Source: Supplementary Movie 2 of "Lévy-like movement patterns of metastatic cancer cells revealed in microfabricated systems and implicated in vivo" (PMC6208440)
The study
The authors film single cancer cells on narrow adhesive lines, where motion is close to one-dimensional, and compare the movement statistics of cell lines with low and high metastatic potential from breast cancer, prostate cancer and melanoma.

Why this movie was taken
It is the example for MCF-7, a human breast cancer line classed as poorly invasive; the cells are untreated. The horizontal grey band is a 20 µm wide transparent glass track coated with laminin or laminin 5 (the paper does not say which for this movie). The dark regions above and below are gold covered with a layer that prevents cell adhesion. Only tracks housing one cell were analysed. There is no chemoattractant gradient. Single panel, phase contrast, 10x objective, no fluorescent marker. One frame every 3 min; 321 frames cover 16 h. No clock or scale bar is visible in the frames supplied; the track width can serve as scale.

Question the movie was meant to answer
How does an MCF-7 cell move along the track over many hours, in terms of distance travelled and changes of direction?

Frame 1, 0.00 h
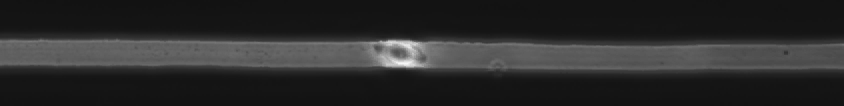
A single MCF-7 cell sits on a laminin-coated strip about as wide as its own body, so it can travel only one way, the other way, or stay put. MCF-7 is an epithelial breast cancer line that normally keeps strong E-cadherin contacts with neighbours; here it has none, and without a chemical gradient any direction must come from within the cell. In crawling cells generally, Rac-driven actin polymerisation pushes out a lamella, integrins (for laminin, mainly α6β1, α3β1 and α6β4) anchor it, and RhoA-driven myosin contraction pulls up the rear. On a line, lamellae at the two ends compete: if one wins, the cell runs; if dominance switches, it reverses. The movie tests how long such a win lasts in a poorly invasive cell.

At the start the cell is attached and partly spread. It spans the track from edge to edge and is roughly 40 µm long, while its bright rim shows that the body is still thick around a darker central area, probably the nucleus. Thinner, darker patches at opposite ends may be small lamellae, and neither clearly dominates, so the cell has no obvious front. One frame cannot show whether it is moving.

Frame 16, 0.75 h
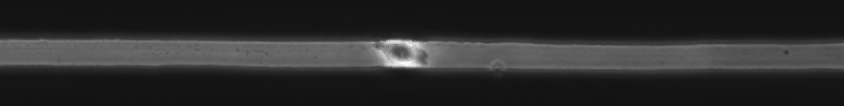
The cell stays put for 45 minutes while both ends remain active, which fits a cell whose two competing lamellae are balanced. The dark patches at the ends change shape from one moment to the next: one fades within minutes and returns by 0.40 h, while the opposite one broadens around 0.50 h, then becomes ragged. Neither gain lasts, and the cell body and the central dark area, probably the nucleus, move by no more than a couple of micrometres with no consistent direction.

Repeated extension and withdrawal suggests that actin still pushes out the edge, but that protrusions retract before their adhesions can carry the body forward. Strong, symmetric attachment to laminin or weak front-rear polarity could each explain this, and phase contrast cannot separate them. The thick, bright rim persists, so the cell has not flattened further either. The stall is so far only a short sample of 16 h.

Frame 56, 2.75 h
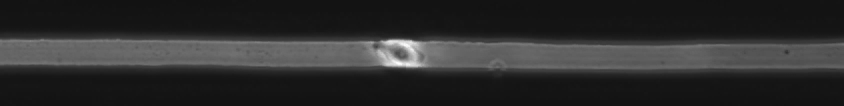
The cell has now stayed in place for nearly three hours, so the stall looks like a lasting state, not a brief pause. Its two ends keep cycling. The patch that was broad at 0.75 h shrinks, is faint by 1.75 h, and darkens again around 2.40 h before fading. The opposite one nearly vanishes at 1.10 h, stretches a few micrometres along the track by 1.75 h, then shortens into a compact dark spot. The probable nucleus does not follow, staying within about 2 µm along the track.

Protrusions keep returning at the same two diagonally opposite corners, each against a different track edge. The cell therefore seems to have a stable two-ended axis, which makes a complete lack of polarity less likely; what it lacks is a winner. Probably adhesions persisting at these corners favour renewed actin growth there, while contraction between them keeps the pull balanced. Phase contrast shows neither adhesions nor force, so this remains a guess.

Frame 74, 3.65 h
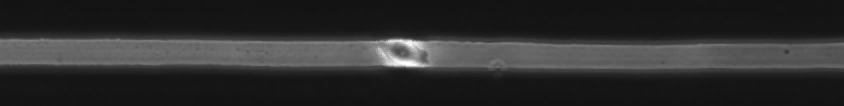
The cell still does not travel, but the balance between its two ends shifts. The end that had gone faint before 2.75 h regrows a broad dark lamella by 2.90 h and keeps one in every view since. The opposite protrusion fades, returns as a compact spot at 3.05 h, then dwindles to almost nothing by 3.65 h. The probable nucleus stays within about 2 µm along the track; its temporary shift of roughly 3 µm toward one track edge, partly undone by 3.65 h, adds no distance.

The stronger lamella alternates between a broad, sometimes two-lobed patch and a narrow wedge, so actin probably keeps rebuilding it without securing a steady advance. Having one active end is evidently not enough here: adhesions left at the quieter end may still hold the rear, or the lamella may pull too weakly. This lamella also reaches the middle of the track, so my earlier picture of protrusion fixed at two corners was too strict.

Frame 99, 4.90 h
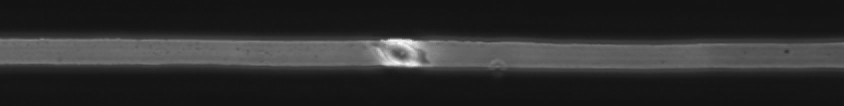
The cell is back to a two-sided tug-of-war, so the one-sided dominance at 3.65 h was a passing imbalance and not the start of a run. The end that had almost disappeared regrows at its old corner, reaching roughly 6 µm along the track edge by 4.05-4.30 h, then thins by 4.50 h and is partly restored by 4.90 h. The opposite lamella never disappears, but narrows to a wedge, shortens to a compact bar at 4.30 h, and broadens again.

At 4.30 h, with one end extended and the other shortened, the probable nucleus sits about 2 µm toward the extended end, then drifts back. This hints that the two ends are mechanically coupled, though the shift is close to the usual jitter. A later shift of 2-3 µm across the track adds no travel.

Regrowth at the same corner supports, without proving, lasting adhesion there. Each protrusion probably collapses before the opposite adhesions release, leaving net displacement near zero after almost five hours.

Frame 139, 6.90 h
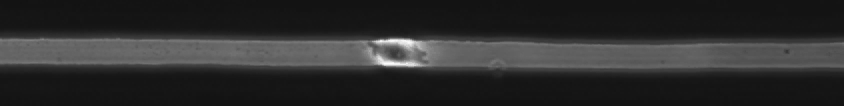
The cell remains stalled at almost seven hours, still in its two-ended tug-of-war, but one end now builds and abruptly loses a protrusion. At the old corner a dark rounded lobe about 7 µm across swells by 5.15-5.20 h, then vanishes within one 3-min interval, and that margin pulls in by about 6 µm. Such speed fits failing adhesions, or collapse of a poorly attached lobe or bleb, better than slow actin withdrawal. The end rebuilds a compact lobe by 5.55 h, broadens by 5.90 h, narrows back to its corner, is shortest at 6.40-6.45 h and is extended again at 6.90 h. The opposite lamella persists throughout, switching between spot, bar, wedge and ragged lobes.

At 5.90 h both ends are broad and the slanted outline squares up, but the slant is back by 6.25 h. The diagonal axis can therefore relax and re-form, probably guided by surviving adhesions or the cortex.

The probable nucleus moves about 2 µm toward the lobe as it grows and about 1 µm back after the collapse. It also shifts 2-3 µm away from the end that shortens by 6.45 h and returns as that end re-extends. These pairings fit mechanically coupled ends, although each shift is small. No shift has yet become travel.

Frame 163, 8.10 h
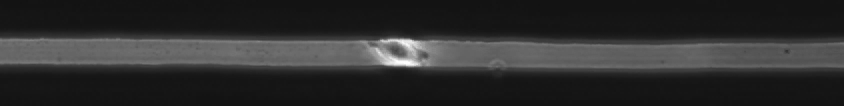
The cell is still stalled at just over eight hours, about halfway through the movie, and its two-ended axis relaxes and re-forms once more. The end with the old corner holds a wedge there until 7.30 h. By 7.50 h it has a broad, notched edge, squaring off the outline, and by 7.70 h this has faded. A compact dark protrusion then returns at the same corner by 7.90 h and persists at 8.10 h. The opposite lamella weakens at 7.10 h, then recovers as a wedge and ragged lobes.

As the slant returns, the probable nucleus tilts and elongates along the diagonal, and bright stripes appear in the cell body parallel to it. This is probably tension between the two anchored corners, perhaps carried by contractile actin bundles; surface folds or phase halos could also make such stripes. The alignment strengthens the idea that the ends are mechanically coupled, with contraction stretching the cell between them instead of releasing either one. The nucleus stays within about 3 µm along the track, so there is still no run and no true reversal.

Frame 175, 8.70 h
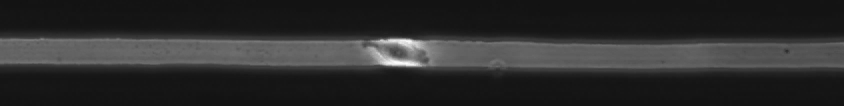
The cell is still stalled, but the two ends now come close to taking turns. By 8.20 h the protrusion at the old corner has faded, while the opposite lamella shifts from mid-track to its own corner and lengthens along that edge by about 4-5 µm up to 8.40 h. It then shortens by 8.50 h, just as the old corner carries a distinct dark tip again. By 8.70 h both ends are extended, the opposite one as a broader lobe.

This half-hour exchange fits ends that compete for shared actin machinery or membrane tension, though one cycle could be chance. The probable nucleus leans about 2 µm toward the lengthening end by 8.30 h and returns by 8.60 h, which agrees with coupled ends but stays within its usual jitter. Neither tip draws the body after it. Probably the adhesions at the far end hold while each new protrusion collapses, so extension again produces stretching and no run.

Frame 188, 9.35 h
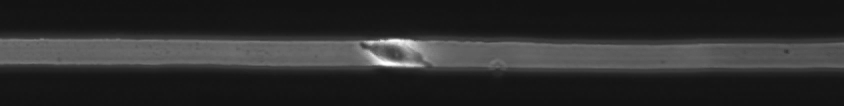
The stalled cell now stretches at both ends at once, so the turn-taking around 8.5 h was not a lasting rule. At the old corner the protrusion is diffuse at 8.80 h, then by 9.00 h swells into a rounded lobe about 9 µm across on a narrower neck. It shrinks to a thin tip by 9.15 h, partly re-forms at 9.25 h and is a narrow wedge again at 9.35 h. A short-lived, actin-driven fan is likely; the rounded shape could also be a pressure-driven bleb.

The opposite lamella narrows into a tip along its own edge, dips at 9.00 h while the lobe is largest, then lengthens again. That dip weakly fits competition, but by 9.35 h the cell is roughly 5 µm longer than at 8.70 h, with its body drawn out along the diagonal. The probable nucleus moves only about 2 µm toward the old corner. Probably both ends hold, so extension becomes stretch instead of travel.

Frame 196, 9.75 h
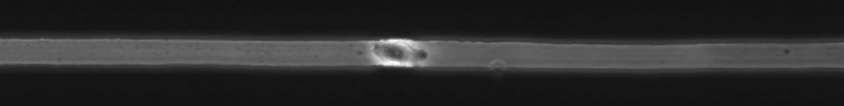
The stretched cell gives way at one end, so the "both ends hold" state at 9.35 h lasted less than half an hour. The end with the dark tip first moves off its track edge toward mid-track and lengthens by about 4 µm, forming a compact knob on a thin neck by 9.55 h. It holds until 9.70 h, then vanishes within one 3-min interval, pulling that margin in by roughly 10 µm. The other end shortens more slowly, from a thin tail along its edge to a two-lobed front by 9.50 h and a rounded mid-track knob by 9.75 h. The cell returns to about its starting length and the diagonal axis relaxes.

Such abrupt loss fits adhesions failing under contractile tension better than gradual actin withdrawal, and repeats on a larger scale what this end did at 5.25 h. A faint speck near the lost tip may be membrane left behind. In the same interval the probable nucleus shifts about 2 µm away from the lost tip, the direction expected if that end had been pulling on it. The shift is too small to count as travel, so this release has not become a run.

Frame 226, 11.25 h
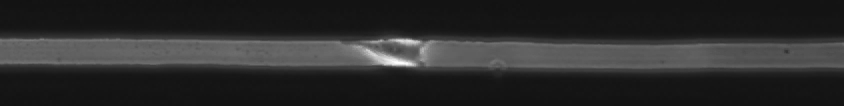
The cell recovers within about 15 minutes from its adhesion failure and turns it into its largest stretch so far, still without travelling. A compact dark lobe returns at the track edge on the end that lost its tip by 10.00 h. From 10.25 h it narrows into a tapering process that lengthens steadily along that edge, adding roughly 22 µm by 11.25 h. Since the tip advances over free track while the body stays in place, this is probably actin-driven extension with adhesions renewed near the tip, and not a fibre left by a retreating cell.

The opposite end fades, regrows a knob, then broadens into a concave, two-lobed front that gains about 5 µm by 11.00 h and loses it again. Concavity between two lobes suggests a tensed edge pinned at two adhesions. The cell is now about 65-70 µm long.

The probable nucleus first recoils further from the lost tip, reaching about 4 µm by 9.90 h and rounding up, then elongates and drifts back by about 4-5 µm toward the growing process. Recoil after loss and return with regrowth support mechanically coupled ends. The asymmetry could precede a run, but the blunt end has not released.

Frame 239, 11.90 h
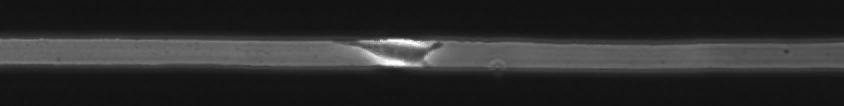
The blunt end answers the long process with its own extension, so the asymmetry at 11.25 h becomes a stronger two-ended stretch, not a run. Its concave front first fills in with a mid-track lobe by 11.35 h, which sharpens and is replaced by 11.60 h by a process at the track edge. Several dark knobs then appear along this margin at 11.70-11.80 h, and by 11.90 h one thick process remains, reaching about 13 µm beyond the earlier front. Probably actin pushes out at several sites and the best-anchored one survives.

The long process meanwhile creeps forward by only about 6 µm, leaving the cell near 90 µm long. Both processes now follow the same track edge, so the diagonal axis has given way to a lopsided one, with a smooth concave arc below the new process that suggests a tensed edge. The probable nucleus stays within about 2 µm, consistent with opposing pulls that nearly cancel. Simultaneous growth also argues against strict competition between the ends.

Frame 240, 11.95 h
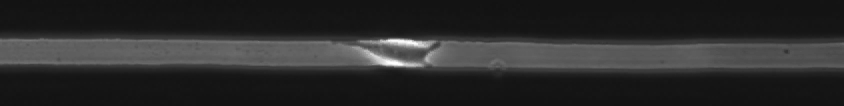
The cell holds its two-ended stretch over this single 3-min interval. The long process keeps its place along the track edge, with its faint tip perhaps 2 µm further out, within the uncertainty of such a thin, low-contrast structure. The opposite process also stays extended along the same edge, although its outline looks slightly slimmer, and the probable nucleus does not shift measurably.

The smooth concave margin beneath the long process is almost unchanged too, which fits an edge under steady tension between lasting attachments. Neither end shows the abrupt loss seen at 9.75 h, so adhesions probably still bear the load on both sides. Three minutes is too short to tell whether the stretch is stable or about to fail, and the cell has still gained no distance.

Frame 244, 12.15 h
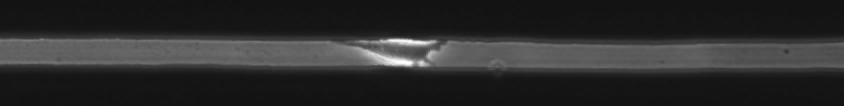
The cell keeps its two-ended stretch, but now pushes mainly at the end that had been blunt. The process there advances steadily along its track edge by roughly 5-6 µm in 12 minutes, while the long opposite process holds its tip and the cell body stays put. Actin is probably still extending the newer process against a firmly held far end, so the gain again becomes length, not travel.

On the same end, the small protrusion at the other track edge takes a different course. It is a compact dark knob at 12.00-12.05 h, then thins to a slanted strand by 12.10 h, as a dark gap opens in the bright rim beside it and persists at 12.15 h. This corner may be losing adhesion as tension concentrates in the two processes; local membrane folding or a small bleb could also break up the rim. The curved margin between the two protrusions moves outward by only about 1-2 µm, so nothing has yet released abruptly.

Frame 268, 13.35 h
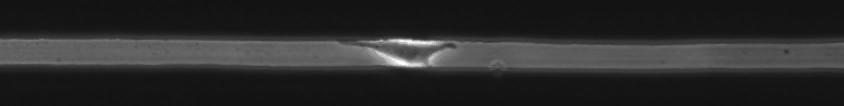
The cell stretches to nearly 100 µm, then loses ground at one end, and its body begins a slow shift along the track. The long process creeps on by about 4 µm until 12.50 h, then its tip pulls back by 8-9 µm within one 3-min interval, probably because adhesions fail under tension. In the next interval the corner below the newer process, by then a thin point beneath a deep concave edge, comes loose as well. A small knob is back at that track edge by 12.95 h, with only a modest corner left at 13.35 h.

From about 12.6 h the probable nucleus, followed by a bright granule within it, moves about 6 µm toward the newer process, and a second granule beside it moves with it. The body margin beneath the long process draws in behind them by several micrometres, while the newer process, now thicker and about 6 µm longer, holds its tip from 12.75 h.

This is the fastest sustained body shift so far and resembles early rear retraction: once one end slips, the end that holds probably pulls the body over. Losing the side corner did not prevent it. The shift is still well below a cell length, and the long process keeps most of its reach at a total length still above 90 µm, so it is not yet a run.

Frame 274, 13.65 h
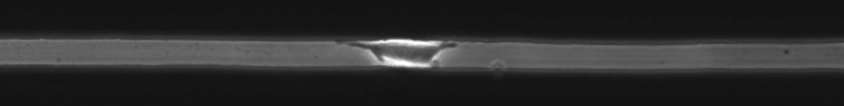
The body stops advancing as the cell adds a side anchor on the end that had been giving way. At the base of the long process, a small dark protrusion interrupts the bright rim by 13.45 h, lingers as a stub until 13.60 h, then by 13.65 h forms a slanted strand crossing most of the way to the opposite track edge. This is probably actin-driven spreading onto free laminin; tension folding the margin could also produce such a strand. New outgrowth here suggests that the retracting side is re-anchoring instead of letting go.

At the other end, the lost corner regrows as a dark spot several micrometres further along its track edge by 13.65 h, and the body becomes a more symmetric, four-cornered shape. The main process there thins around 13.50-13.55 h and recovers, while both far tips hold within a few micrometres.

The probable nucleus keeps the ground it gained by 13.35 h but adds less than 1 µm. The added anchorage on both sides probably halts the shift before it can become a run.

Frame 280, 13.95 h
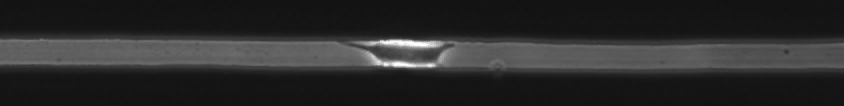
The cell consolidates its new side anchors into a broader, four-cornered shape, and its body stops leaning further toward the newer process. At the base of the long process, the slanted strand seen at 13.65 h becomes part of the body margin: the bright wedge behind it narrows, and by 13.80-13.95 h the dark body reaches about 3 µm closer to the track edge, bounded by a smooth concave arc. Because the strand persists and the body fills in behind it, local spreading onto laminin now looks more likely than a passing fold. The rim thins and breaks up along this edge, so the cell is probably flattening there, although rim brightness only roughly reports thickness.

At the opposite end, the side protrusion fades by 13.75 h, returns as a low knob around 13.85 h and weakens again, while the adjoining margin keeps a gain of a few micrometres. Both main tips hold within about 3 µm, leaving the cell near 90 µm long.

The probable nucleus slips back by about 1-2 µm toward the long process, close to its usual jitter. If real, this would fit the new anchor taking up load and opposing the earlier shift.

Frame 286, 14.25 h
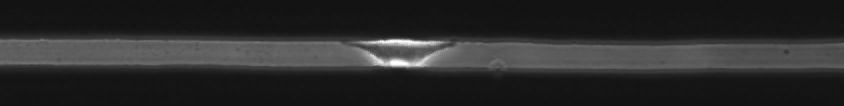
The cell loses its side anchor beneath the newer process while the one beneath the long process largely holds, and its body moves back toward the long process. At the base of the newer process, the side corner pulls in by roughly 10 µm along its track edge within 3-6 minutes, turning the steep margin into a long slanted one. It then pauses until 14.20 h and gives up another few micrometres by 14.25 h. This step-and-pause course fits adhesions failing under contractile tension, with remaining ones briefly catching the load, although active withdrawal of the edge remains possible.

By 14.25 h the margin beneath the long process also slopes inward slightly, and the rim between the two sides shrinks to a short, intense patch. The cell is probably gathering and thickening over a narrower base there.

The probable nucleus shifts about 3 µm toward the long process in these 18 minutes, undoing part of the displacement of 12.6-13.35 h. Both far tips stay within a few micrometres, so the cell is still near 90 µm long. The side anchors do not set its length, but they probably help decide where the body sits between the tips.

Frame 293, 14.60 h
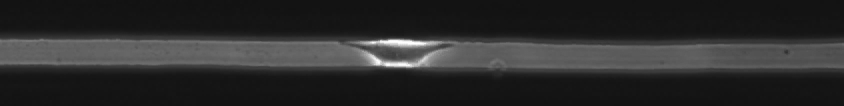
The cell holds its two main tips and its narrower base while its body keeps sliding back toward the long process. The probable nucleus moves another 2-3 µm that way by 14.60 h, so most of the displacement gained by 13.35 h has been undone. Since both far tips stay within a few micrometres and the cell remains near 90 µm long, the body is re-centring between fixed ends and not crawling with them. Contraction probably draws it toward the better-anchored side now that the corner beneath the newer process is gone; elastic recoil after the same loss would look similar.

The base itself settles. The short, intense rim patch between the two slanted margins flattens into a longer, more even band by about 14.40 h and stays so, while the dark body fills in by 1-2 µm toward that track edge. The thickening suggested at 14.25 h was therefore brief; cytoplasm and cortex probably redistribute once the side adhesions are gone, although halo brightness is only a rough guide to thickness.

At the far tip of the newer process, a compact dark knob is clear at 14.35-14.50 h and slimmer by 14.60 h, with no lasting gain. Actin probably still probes there, but the advance is not secured.

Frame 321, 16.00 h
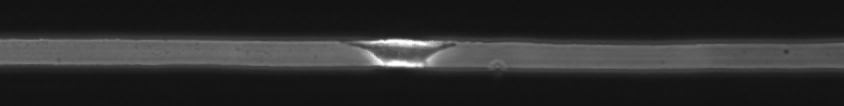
The cell ends the 16 h with its body back near its old site, and it rebuilds one of the side anchors missing at 14.60 h. Beneath the thicker, dark-tipped process, the margin spreads along the opposite track edge by roughly 8 µm, mostly by 15.05 h, peaking around 15.30 h. It is steep at 15.55 and 15.75 h and gives back a few micrometres by 16.00 h. Such gradual outgrowth fits actin-driven spreading onto laminin; the earlier abrupt losses looked more like adhesion failure. The other side corner spreads briefly around 15.55 h, then withdraws.

The probable nucleus moves about 2 µm further toward the long process until 15.00 h, then drifts back by 2-3 µm once the opposite side anchor has regrown, which fits a body balanced between anchors. Both far tips hold within a few micrometres, so the cell stays near 90 µm long.

Over the whole movie, this MCF-7 cell has more than doubled its length without a sustained run. Its only marked body movement is a shift of about 8 µm one way from 12.0 to 13.7 h and a similar distance back by 15.0 h, leaving the nucleus about 3 µm from its start. The cell protrudes repeatedly, yet probably fails to pair a winning front with lasting release of the rear. One cell cannot establish how typical this is.

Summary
A crawling cell travels when one actin-driven front wins and myosin contraction frees the opposite end from its integrin adhesions. This MCF-7 cell protruded for 16 h without completing that sequence. Until about 9 h it stayed roughly 40-55 µm long, its two lamellae growing and collapsing, often at diagonally opposite corners, while the probable nucleus wandered within about 6 µm. Neither an abrupt lobe collapse (5.25 h) nor near turn-taking (8.2-8.7 h) started a run. At 9.75 h one stretched end gave way within 3 min, probably through adhesion failure, and the nucleus recoiled about 4 µm by 9.90 h. The cell then extended a long process there (10.25-11.25 h) and another at the blunt end by 11.90 h, reaching nearly 100 µm at 12.50 h. At 12.55 h the long process lost 8-9 µm, and the body shifted toward the newer process. New side anchors formed at 13.65 h, a corner beneath the newer process failed at 14.0 h, and the body slid back by 15.0 h. Protrusion thus became stretch and a small out-and-back shift, probably because neither end released for long.

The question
This MCF-7 cell hardly travels. Its ends lie about 40 µm apart at 0.00 h and just over 90 µm apart at 16.00 h, yet the midpoint between them differs by only a few micrometres, because it extended about 25 µm each way. The nucleus ends about 3 µm from its start, and its whole range is about 9 µm. There is one slow change of direction: about 8 µm toward the newer process from 12.0 to 13.7 h, mostly after 12.6 h, then a similar distance back by 15.0 h. This is less than a tenth of the cell's length each hour, so it is not a run. In the paper's MDA-MB-231 movie, by contrast, the invasive cell crosses several hundred micrometres of track.

The movie answers clearly for this cell, but only partly for MCF-7: one cell gives no movement statistics. In MDA-MB-231 cells on lanes, spread states with oscillating or steady ends alternate spontaneously with moving states (PMC11062138), so this cell may simply have stayed in a spread state. Late on, the nucleus is followed only by bright granules moving together.

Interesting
1. The cell doubled its length only after the 9.75 h collapse. Losing an end may have let it re-anchor farther out, but the smaller collapse at 5.25 h was not followed by lengthening; slow spreading or cell-cycle progression may be responsible. The order is certain, causality is a guess. Test: detach one end by laser ablation or local trypsin and compare later length with uncut cells, using a cell-cycle reporter.

2. Both long processes followed the same track edge. Adhesions or actin bundles may concentrate at the adhesive border, or the edge's physical step may guide them. The alignment is clear, the mechanism is not. Test: image paxillin and F-actin on flat printed lines and on stepped tracks of several widths.

3. The body moved away from a tip that slipped (9.75 and 12.55 h) and returned after a side anchor formed behind it (13.65 h), while the main tips stayed out. Tips may set the cell's length and the balance of anchors the body's position. I am confident of the movements, less of the forces; work on other cells found rather weak front-rear interaction (PMC11062138). Test: combine traction microscopy with paxillin imaging, then cut one tip or one side anchor, inhibit myosin mildly, or lower laminin density to see whether easier release allows a run.

